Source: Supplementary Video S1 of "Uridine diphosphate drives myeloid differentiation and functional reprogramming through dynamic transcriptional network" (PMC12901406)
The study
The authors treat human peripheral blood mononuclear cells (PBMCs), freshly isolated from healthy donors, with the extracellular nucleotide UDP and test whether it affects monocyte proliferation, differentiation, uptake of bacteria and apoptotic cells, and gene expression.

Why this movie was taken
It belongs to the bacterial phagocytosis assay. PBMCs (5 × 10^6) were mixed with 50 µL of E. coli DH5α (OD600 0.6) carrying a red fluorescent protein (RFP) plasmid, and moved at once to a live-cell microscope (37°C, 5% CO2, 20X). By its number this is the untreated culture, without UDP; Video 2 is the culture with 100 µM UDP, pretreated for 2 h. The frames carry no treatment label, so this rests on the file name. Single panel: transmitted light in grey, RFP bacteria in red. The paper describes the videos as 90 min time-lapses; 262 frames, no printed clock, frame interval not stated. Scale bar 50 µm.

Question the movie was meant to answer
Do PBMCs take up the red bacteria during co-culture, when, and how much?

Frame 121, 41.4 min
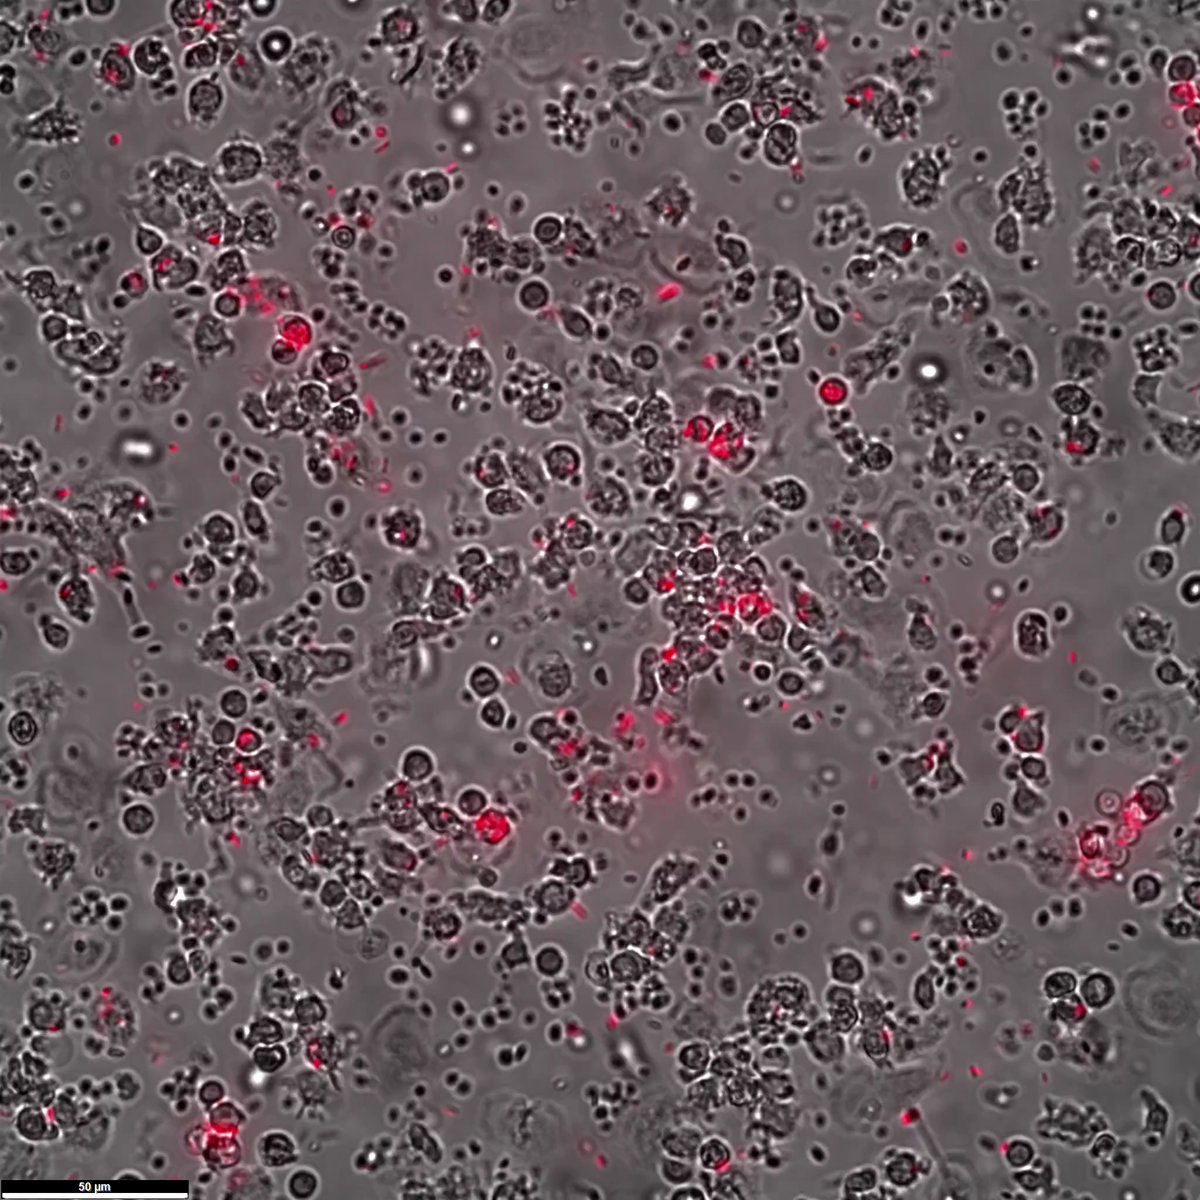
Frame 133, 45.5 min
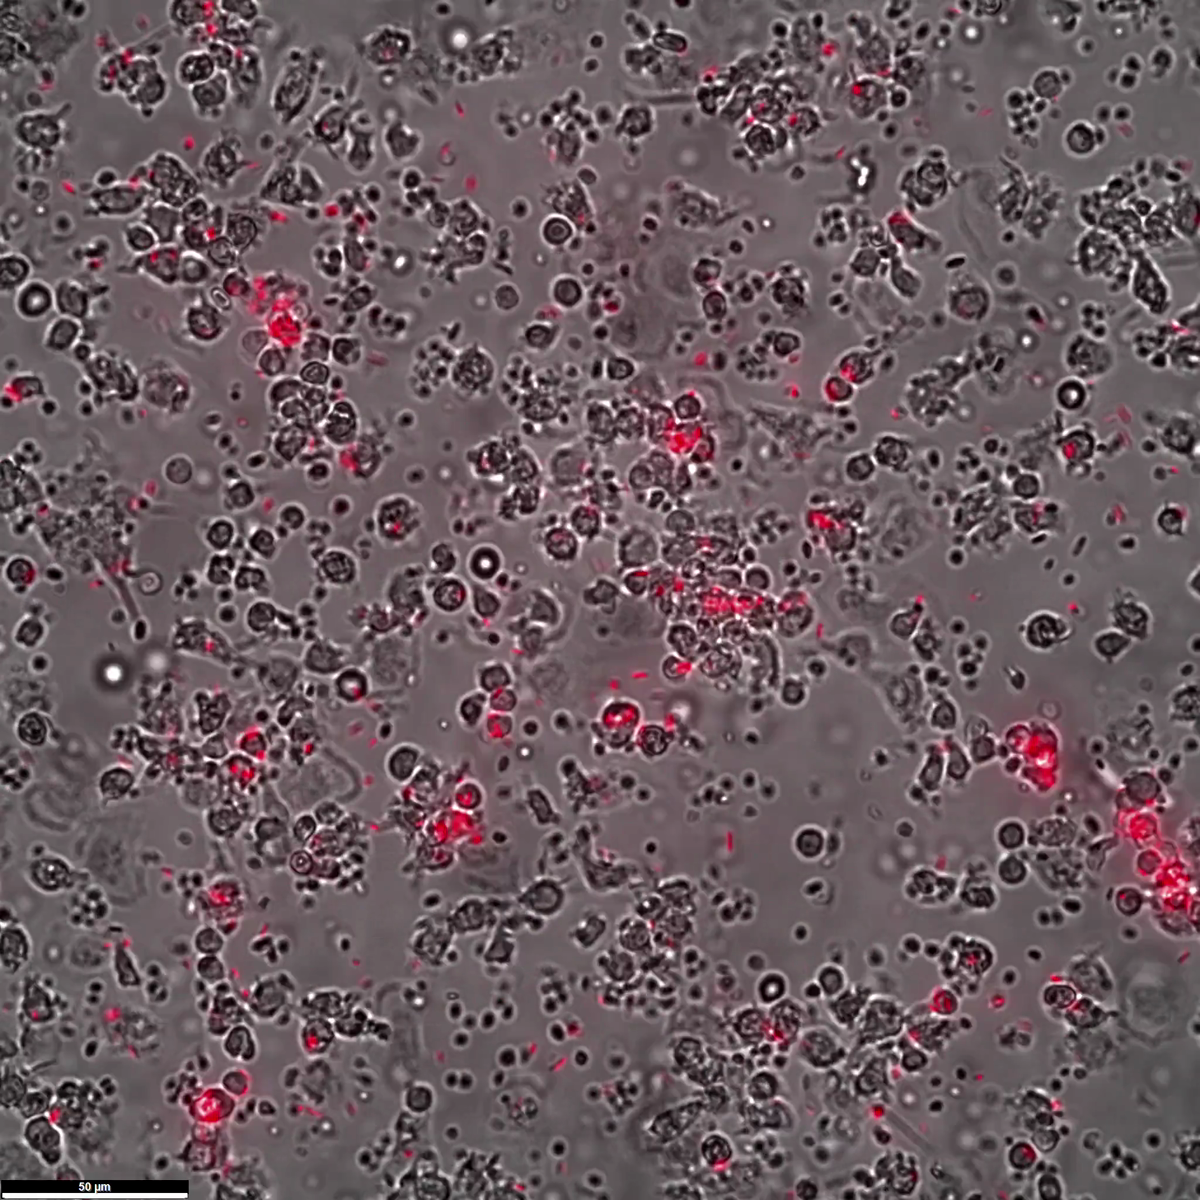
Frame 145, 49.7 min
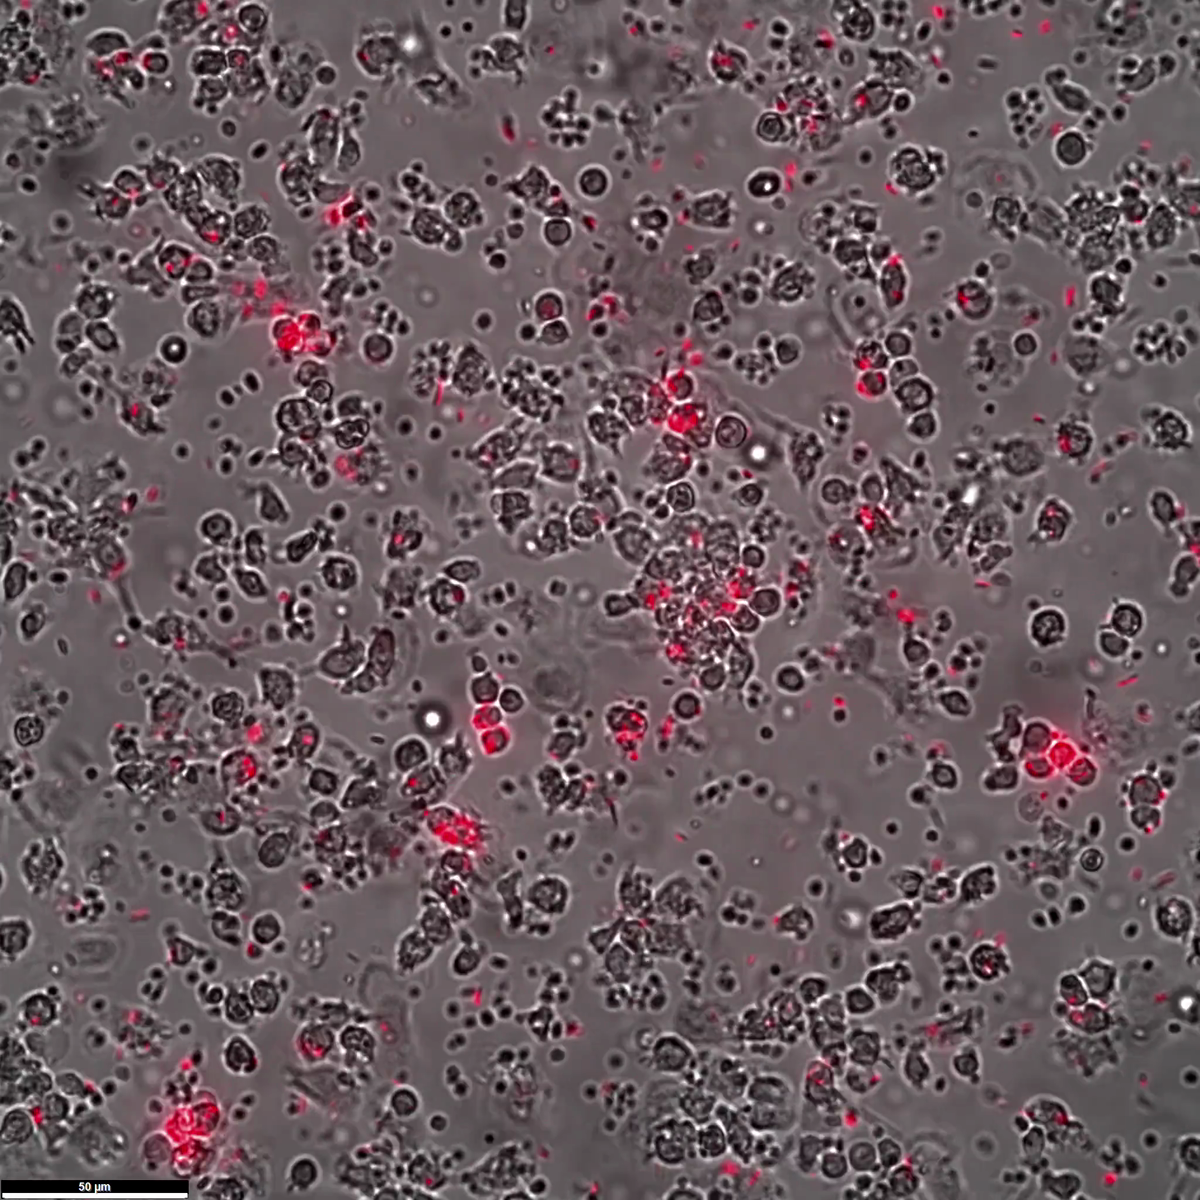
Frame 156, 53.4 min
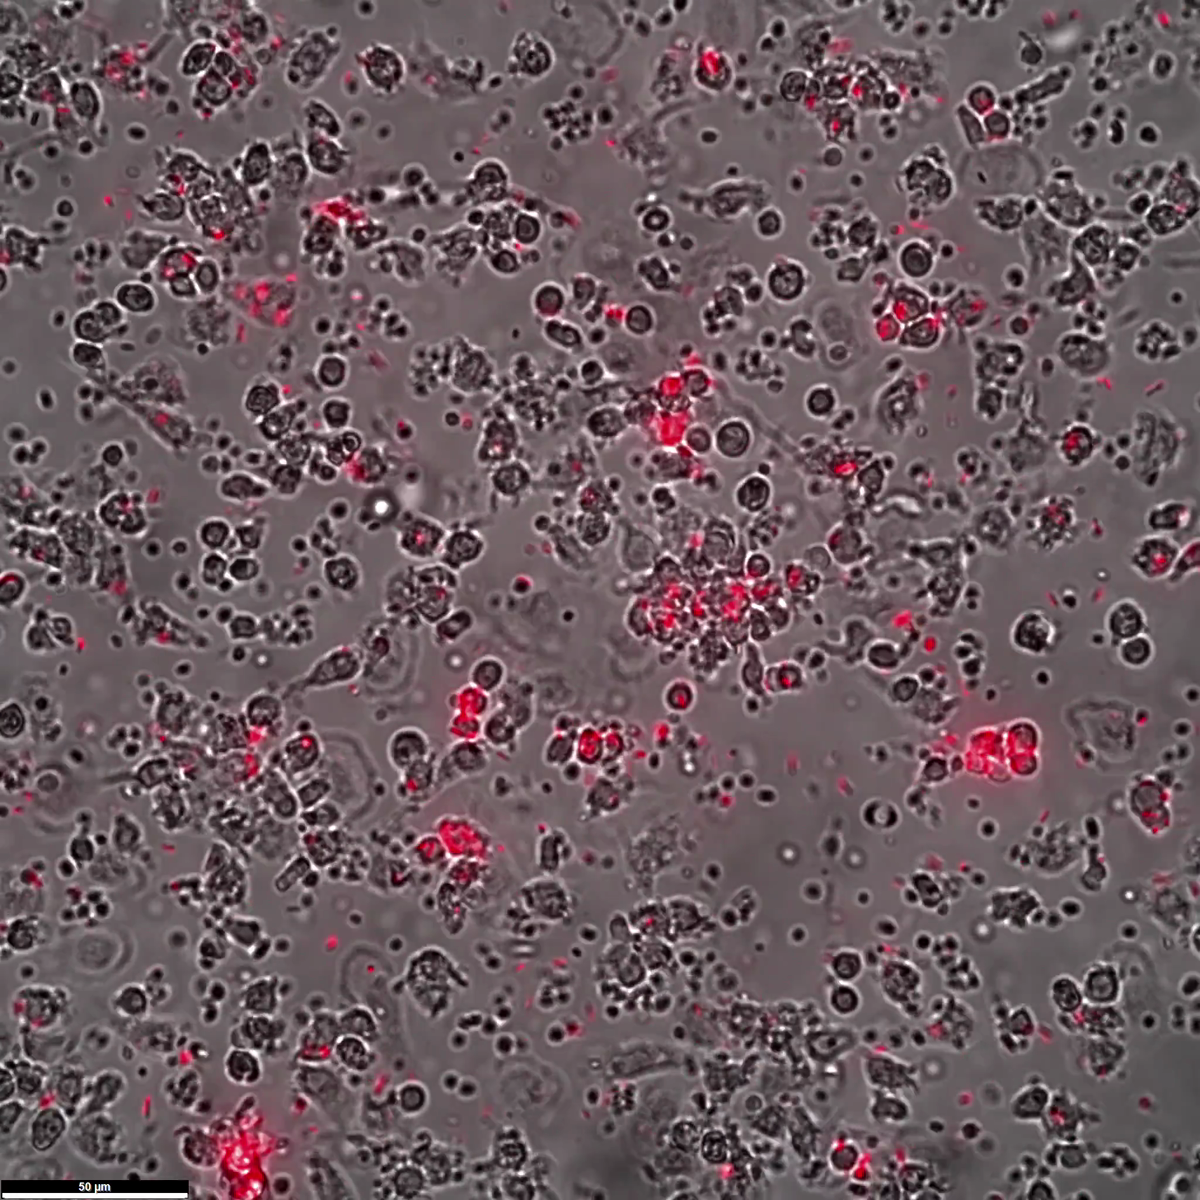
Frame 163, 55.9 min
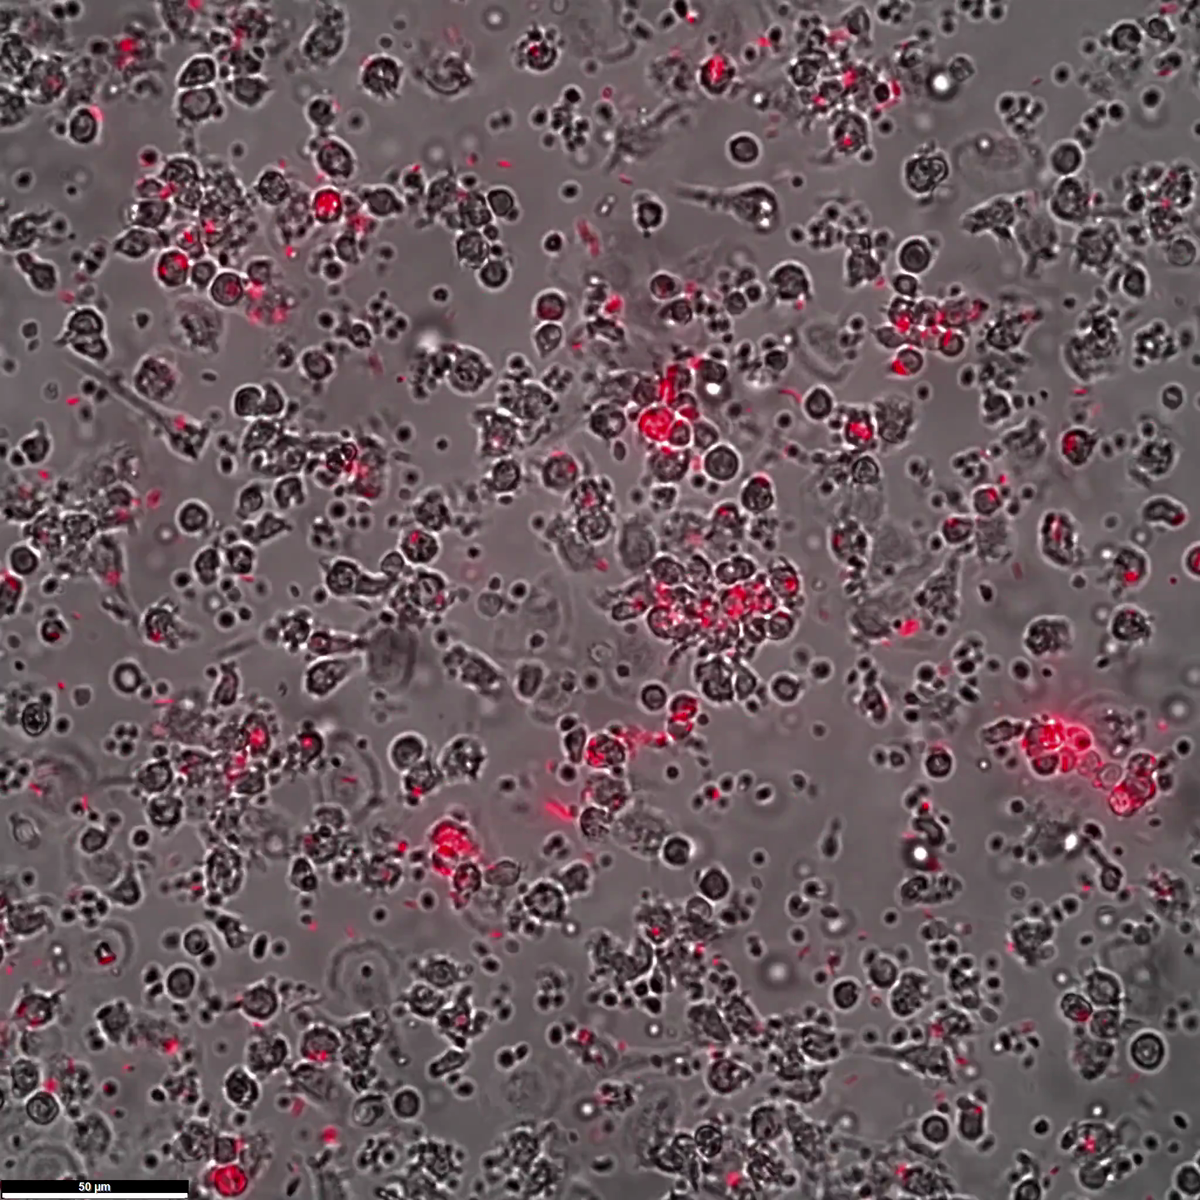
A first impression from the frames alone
RFP bacteria appear to pass from a small round cell to a granular, monocyte-like cell. Seen: the round cell carries bright RFP across its face until about 43 min. A granular cell with almost no RFP then touches it. By 45-46 min the contact and the granular cell's margin carry a patch, while the round cell keeps mainly a rim. From about 47.6 min the patch lies within the granular cell's outline and shifts with it. A loss matched by a neighbour's gain is hard to explain by settling or bacterial growth. Known: macrophages have been reported to strip E. coli from red blood cells (PMC6410693), so hand-over from a carrier cell is plausible. Inference: the round cell is lymphocyte-like, its load was largely at its surface, and non-phagocytes in PBMCs may collect bacteria and present them to monocytes. If common, counting RFP-positive cells would mix carriers with phagocytes. This is one event in one focal plane.

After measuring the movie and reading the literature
Granular blood cell takes bacteria off a neighbour
In one movie of human blood cells mixed with red E. coli, a round cell that had gathered red bacteria lost more than half of its red signal within about three minutes of being touched by a larger granular cell, which gained a lasting red patch; a second, similar event was found in the same movie, with less certain cell identity.

Limits first. Two measured events come from one movie; only one has secure cell identity. No raw channel, outside-only label, z-stack or cell-type label exists, and contacts were not counted. Video 2 gave no clear case, in crowded conditions.

Event 1 is visible in the pixels. A round cell, almost still, gathers red from frame 80, first as rim tufts; its signal rises from 13k to 50k and is flat at 50-54k just before contact. A larger granular cell without measurable red touches it at about frame 125. Within three minutes the round cell falls to 20k while the granular cell rises to 22-26k. Red bridges the contact, then lies within the granular outline and stays with that cell until frame 165, when the cells lie apart.

Event 2 is more abrupt: about 60k on a round cell becomes 2k between frames 214 and 217, while its granular neighbour goes from 5k to 46-52k. A dark round neighbour overlaps it, so the bare cell may not be the carrier. A third case, frames 70-88, is only suggestive.

Several measurements count against a simple reading. The pair's total in event 1 dips to 38k and later reaches 67k. The carrier's reading doubles at frames 140-144 without a seen source, while still near its partner. A free clump of 14-16k passes at frames 127-128, although the total does not rise when it leaves. Falls of over 40% occur in 4 of 165 control windows in Video 1 and 3 of 106 in Video 2, many without transfer. Of ten other detector hits viewed, none was a clear transfer. What singles these two events out is a matching gain in the touching cell.

Seen, then: red signal passes, to good approximation, from a round to a granular cell at contact, twice. Untested: whether the load was external, alive or internalised, which cell types these are, what drives it, and how common it is. 'Presentation' is not needed.

The paper's Fig. 4, DataSheet1 and the passages read do not report it; its index calls the red intracellular and divides by all PBMCs. The nearest opened paper shows macrophages taking opsonised E. coli from pig erythrocytes. What remains new is a self-loaded round mononuclear-looking carrier in a human PBMC culture: a new case of a known kind. CD3, CD14 and CD19 labels with an outside-only anti-E. coli antibody would decide.

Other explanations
1) Free bacteria land on the granular cell while the carrier loses signal for another reason (0.1). FOR: a free clump of 14-16k passes at frames 127-128, comparable with much of the 22k patch, and most of the recipient's 6.8k at frame 127 is that clump. AGAINST: it is gone at frame 129, the pair's sum does not rise then (46.1k to 46.5k), and it does not explain the 30k loss.
2) Rotation, focus or mask geometry (0.15). FOR: red moves between face and rim, and the carrier's reading doubles at frames 140-144. AGAINST: flat for eight frames before contact; it cannot fill the neighbour. Control: single-cell red objects vary by a median 9% within 8-frame windows, and 4 of 165 windows in Video 1 and 3 of 106 in Video 2 fall by over 40%; so large falls also occur without hand-over, e.g. by focus change or clump break-up. A matched test of neighbour gain at random contacts was not run.
3) Cell overlap or identity swap (0.05 for event 1; 0.25 for event 2). A dark round cell overlaps the red one at frames 204-206 and 213-214, so in event 2 the bare cell may be that neighbour and the red cell may have been engulfed or covered.
4) Transfer of internal bacteria by trogocytosis, or uptake of part of a dying carrier: inside the 0.7, not separable here.

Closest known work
NEAREST, opened by passages: PMC6410693, opsonised, labelled E. coli on pig erythrocytes removed by alveolar macrophages, by time-lapse and flow cytometry. Same: bacterium, carrier to phagocyte, carrier left intact. Left as new: a round mononuclear-looking carrier that loads itself in a fresh human PBMC culture, and a hand-over within 1-3 min, in 2 events.
PMC3791455 (passages): macrophages lift surface-bound fimbriated E. coli. Differs: coated surfaces, not another cell.
PMC4786427 (passages) and PMC12043706 (passages): macrophages acquire bacteria from other cells by trogocytosis/merocytophagy. Differs: infected macrophage donors with bacteria inside, hours.
PMC3022012 (passages; abstract): macrophages strip antibody and antigen from B cells soon after contact. Differs: cargo is not bacteria.
PMC5053978 (passages) and PMC5691066 (abstract only): T cells capture bacteria from dendritic cells, the opposite direction.
PMC6685086 (Listeria, marginal zone B cells, macrophages, dendritic cells): known only from a reference list, not in the open collection; it may be closer and is unchecked.

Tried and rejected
A blind detector for single-cell-sized red objects losing over 40% of signal gave 9 hits in Video 1 and 4 in Video 2. It recovered event 1. Of the 12 other hits I viewed 10: 0 clear transfers, 1 suggestive (event 3), the rest mainly focus change, clump break-up or unclear; 2 were not viewed. The detector missed event 2, so its negatives are weak. Of 12 long-lived tracks viewed (6 per movie), 1 was clear (event 2), 0 of 6 in Video 2. A Video 2 candidate at (536,220) was rejected: the tuft was on the neighbour before the round cell's red vanished. CORRECTION to my first version: the red object followed at frames 164-210 looks granular, so it is not evidence that round carriers keep their load through contact. But in event 1 itself the carrier kept or regained 32-37k while still touching the granular cell after frame 143, so contact did not strip it further.

